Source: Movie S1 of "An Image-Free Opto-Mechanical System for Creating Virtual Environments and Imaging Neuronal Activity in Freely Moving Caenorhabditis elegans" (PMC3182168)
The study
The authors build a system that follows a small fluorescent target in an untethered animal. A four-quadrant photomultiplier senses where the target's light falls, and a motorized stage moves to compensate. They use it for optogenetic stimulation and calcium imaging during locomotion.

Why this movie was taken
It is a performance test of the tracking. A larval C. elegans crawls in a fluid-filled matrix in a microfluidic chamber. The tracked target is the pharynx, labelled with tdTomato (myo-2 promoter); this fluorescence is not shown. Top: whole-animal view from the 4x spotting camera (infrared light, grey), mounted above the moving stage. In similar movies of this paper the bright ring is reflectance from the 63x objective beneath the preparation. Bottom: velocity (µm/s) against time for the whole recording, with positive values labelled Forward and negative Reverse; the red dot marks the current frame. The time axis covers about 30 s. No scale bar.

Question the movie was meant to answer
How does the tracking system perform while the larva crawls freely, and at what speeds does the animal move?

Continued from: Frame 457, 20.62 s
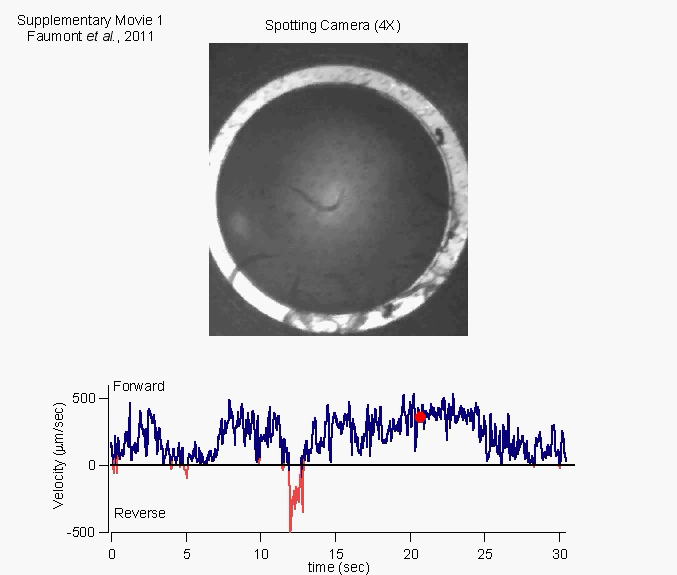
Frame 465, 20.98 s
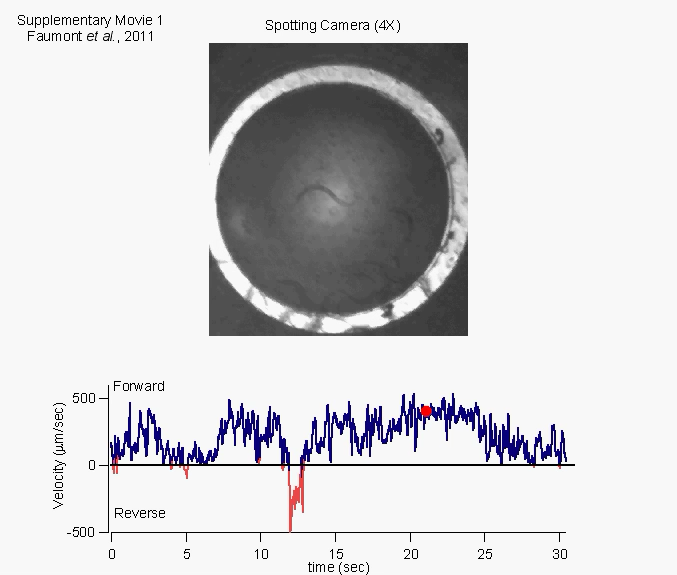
The larva keeps up its quick forward run, sending another half-wave from head to tail. The bend that left its head hooked has reached the tail by 20.8 s, while the head already curls to the opposite side. By 20.94 s that new bend forms a crest in the rear half, and the front is starting to flatten the other way, giving a shallow S. The timing fits the earlier estimate of about 2 undulations per second, with neck muscle drive switching sides and B-type motor neurons probably passing each bend back.

Speed rises from about 370 to 460 µm/s, dips to about 300 at 20.9 s, and returns to about 410, with landmarks drifting rearward throughout. The dip again comes as the head bends to the same side as in the last two slow readings, and the opposite bend brings none. Once-per-cycle slowing on one side therefore fits the last three cycles, though this dip is shallower. A wider head swing or a weaker stroke on that side could cause it.

Faint curved objects lie ahead and alongside; whether they are worms, tracks or debris is unclear.

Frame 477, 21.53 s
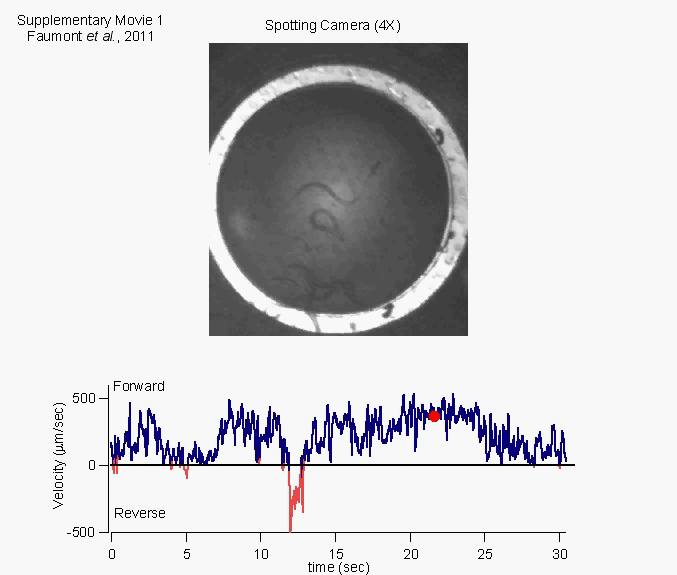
The larva sustains its quick forward run, completing slightly more than one undulation cycle. The old bend runs off its tail, the opposite bend travels from behind the head into the rear half, and by 21.53 s the original crest is rebuilt there with the head already curling up. That gives about 2 cycles per second. Speed stays near 370–450 µm/s through bends to both sides, consistent with steady drive from B-type motor neurons and little loss of thrust.

The curved object ahead of the larva is very probably a second live worm, which answers the earlier uncertainty: while drifting rearward with the landmarks, it tightens from an open arc to a hook and then a nearly closed loop. This resembles an omega turn, probably from sustained one-sided muscle contraction, but its head and direction of travel are unclear.

The tracked larva passes close beside it without slowing or retreating. Contact is not evident, so this says little about its touch sensitivity.

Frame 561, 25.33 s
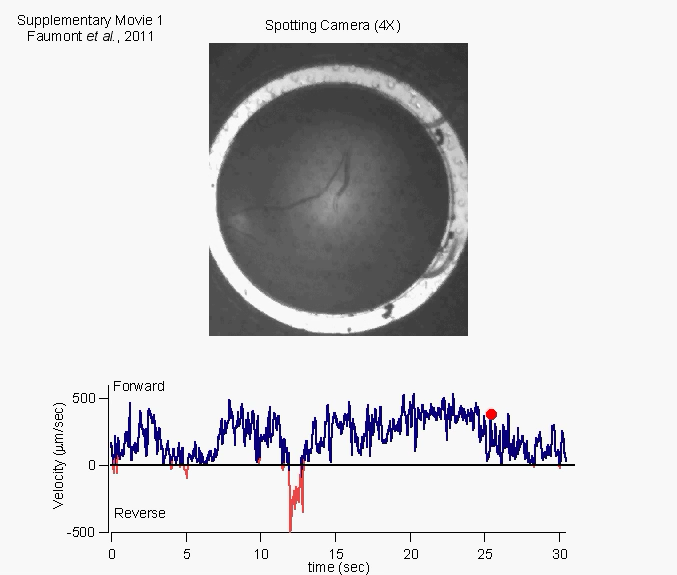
The larva completes its fastest sustained run, then begins a more irregular forward phase. Until about 24.5 s it makes about six undulations at 2 per second, mostly at 330–460 µm/s, while its heading swings through nearly a right angle. No coil occurs, so a mild head and neck steering bias on a strong B-type motor neuron rhythm is likely.

The second worm opens from its loop within about half a second and crawls on, bending, close behind the larva's tail, so it is certainly alive.

At about 24.2 s another worm lies across the larva's path, its rear at the end of a long, thin, faint line. The larva's head meets the junction of worm and line at 24.3–24.5 s, and the other worm crawls away. Speed falls from about 400 to 205 µm/s by 24.6 s and to about 55 near 25.1 s, without a reversal, before a brief rebound near 390. The line keeps its shape and reaches the larva's tail by 25.33 s, confirming forward progress; it may be an old worm track or a discontinuity in the matrix. Touch with the other worm or altered grip at the line could have disrupted propulsion, but overlap does not prove contact, and a spontaneous fall in AVB-driven forward drive is equally possible.

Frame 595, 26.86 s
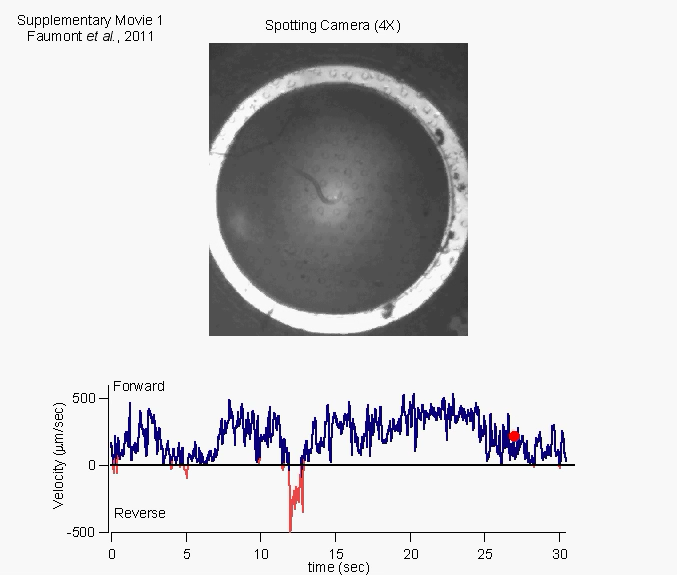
The larva has shifted from steady running to stop-start forward crawling while steering to one side. Its head hooks sideways by 26.05 s, the bend then eases as the rear swings in behind, and by 26.86 s the head is hooked deeply toward the same side again. A renewed head-and-neck steering bias is likely.

Speed falls from about 390 µm/s to near zero at the first hook, recovers to 150–250 with one brief reading near 390 at 26.5 s, dips at once to about 50, then returns to about 225 without reversal. During the second dip the tail also barely advances past the faint line, so this looks like a true near-pause, not just head swing. Net progress is only about one body length in 1.5 s. The line keeps its shape, as a track or matrix flaw would, and slow movement continues after the front has left it, weakening it as the cause. Reduced forward motor drive is plausible.

Another worm undulates past nearby, changing shape and moving against the landmark drift. The larva does not retreat, and no contact is visible.

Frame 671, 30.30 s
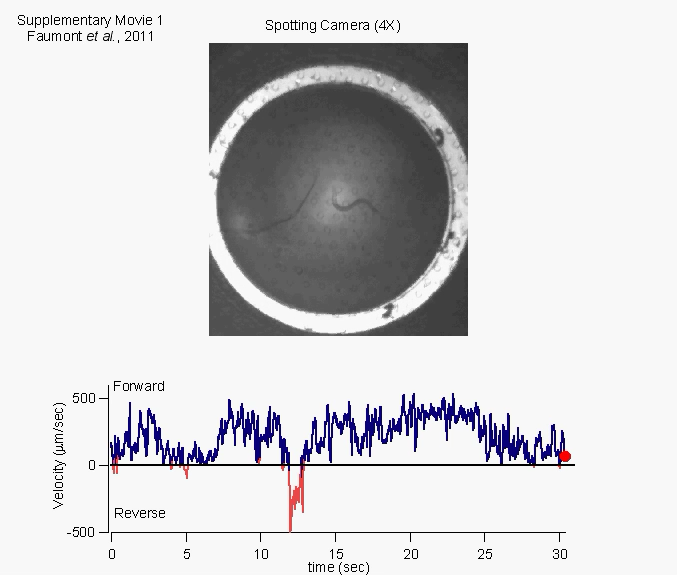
The larva spends the end of the recording in slow, stop-start forward crawling while turning well past a right angle, back toward the faint line it crossed earlier. Its head hooks to one side by 27.99 s, and by 28.58 s the bend has moved into the rear half with the front nearly doubled back. The head then swings the other way, hooks again to the original side by 29.71 s, and now starts the opposite bend as the body forms an S. Every bend still runs from head to tail, but a cycle now takes about 1.4 s, only about 0.7 undulations per second. Deeper bends on one side fit a persistent head-and-neck steering bias on a slowed B-type forward rhythm.

Speed swings between about zero and 300 µm/s, ending near 70. Its tiny negative dips accompany no visible retreat. The slowness persists a body length or more from the line, further weakening the line as the cause.

As at 3–7 s, slowing accompanies turning, perhaps through shared motor control. The head remained near the objective's axis in every view, including those of the turns and the single reversal.

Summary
The larva moves by passing alternating body-wall muscle contractions along its body while the surrounding matrix resists sideways slip. In other work, B-type motor neurons drive forward waves, A-type neurons drive backward ones, and head and neck neurons steer; none of these is visible here. At roughly 200–250 µm long the animal is probably an early L1, which has only three of the adult's eight ventral cord motor neuron classes at hatching (PMC3240509).

From 0 to 3 s it makes two deep bends to one side and crawls forward. From about 3 to 7 s it slows, mostly below 150 µm/s, and threads its body through a near-omega bend, then runs mostly at 200–450 µm/s, at about 1.6 undulations per second. Its one clear reversal, at about 11.9–12.6 s, sends bends from tail to head, takes it back about nine-tenths of a body length and ends in an omega-like turn, complete by 14.1 s. It then crawls forward, and between about 15 and 18 s turns repeatedly in one rotational direction. From about 19.5 to 24.5 s it makes its fastest sustained run, at about 2 undulations per second, passing particles and another live worm. It then meets a further worm and a faint line, and forward crawling becomes slow, irregular and strongly curved, at about 0.7 undulations per second by the end.

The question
The movie answers this partly. The larva's head stays near the objective's axis in every view, including the turns, the reversal and the fast run, so tracking follows natural behaviour without obvious loss. The velocity trace shows mostly 0–500 µm/s forward, about 330–460 in the fast run, with brief peaks slightly above 500. The reversal touches about −480 and holds near −150 to −300. Averaged over each second, landmark drift follows the trace closely (correlation 0.97), so the speeds reflect real travel. However, pharyngeal fluorescence and tracking error are not shown, so precision under the 63x objective cannot be judged, and head swing contributes to momentary speeds.

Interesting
1. The larva undulates at up to 2 cycles per second, faster than adults crawl, yet slips little. It advances close to one body length per cycle at 1.6, 2 and 0.7 cycles per second, so rhythm, rather than grip, seems to set its speed. The matrix is a hexagonal array of round features, probably posts, about 40 µm apart. Adults in liquid-filled post arrays likewise combine a fast swimming rhythm with low slip (PMC2430527), though in square arrays matched to their wavelength; small body size could also raise the rate. I am fairly confident of the rhythm, less of the cause. Varying post spacing and fluid viscosity, across larval stages, would test this.

2. Apart from the opening turn, the larva makes all its deep turns to the same side: the fold at 3–7 s, the omega-like turn, the turns at 15–18 s and those after 25 s. In adults, omega turns are ventral, so this side is probably ventral. The early and late bouts come with slowing, but the fast run also curves, the other way, so coupling of slowing to turning is uncertain. Scoring curvature and ventral side in many larvae, with SMD/RIV imaging, would test it.

3. The reversal began about 0.4 s after the head overlapped a small particle, but later encounters brought no retreat. The first of these came as the larva was still uncoiling, and in adults turning suppresses touch-evoked reversals (PMC10617738); the later ones came mostly during forward crawling. The reversal may be spontaneous, or responsiveness may have changed. Confidence is low; controlled nose touches in wild-type and ASH- or FLP-ablated larvae would separate these.

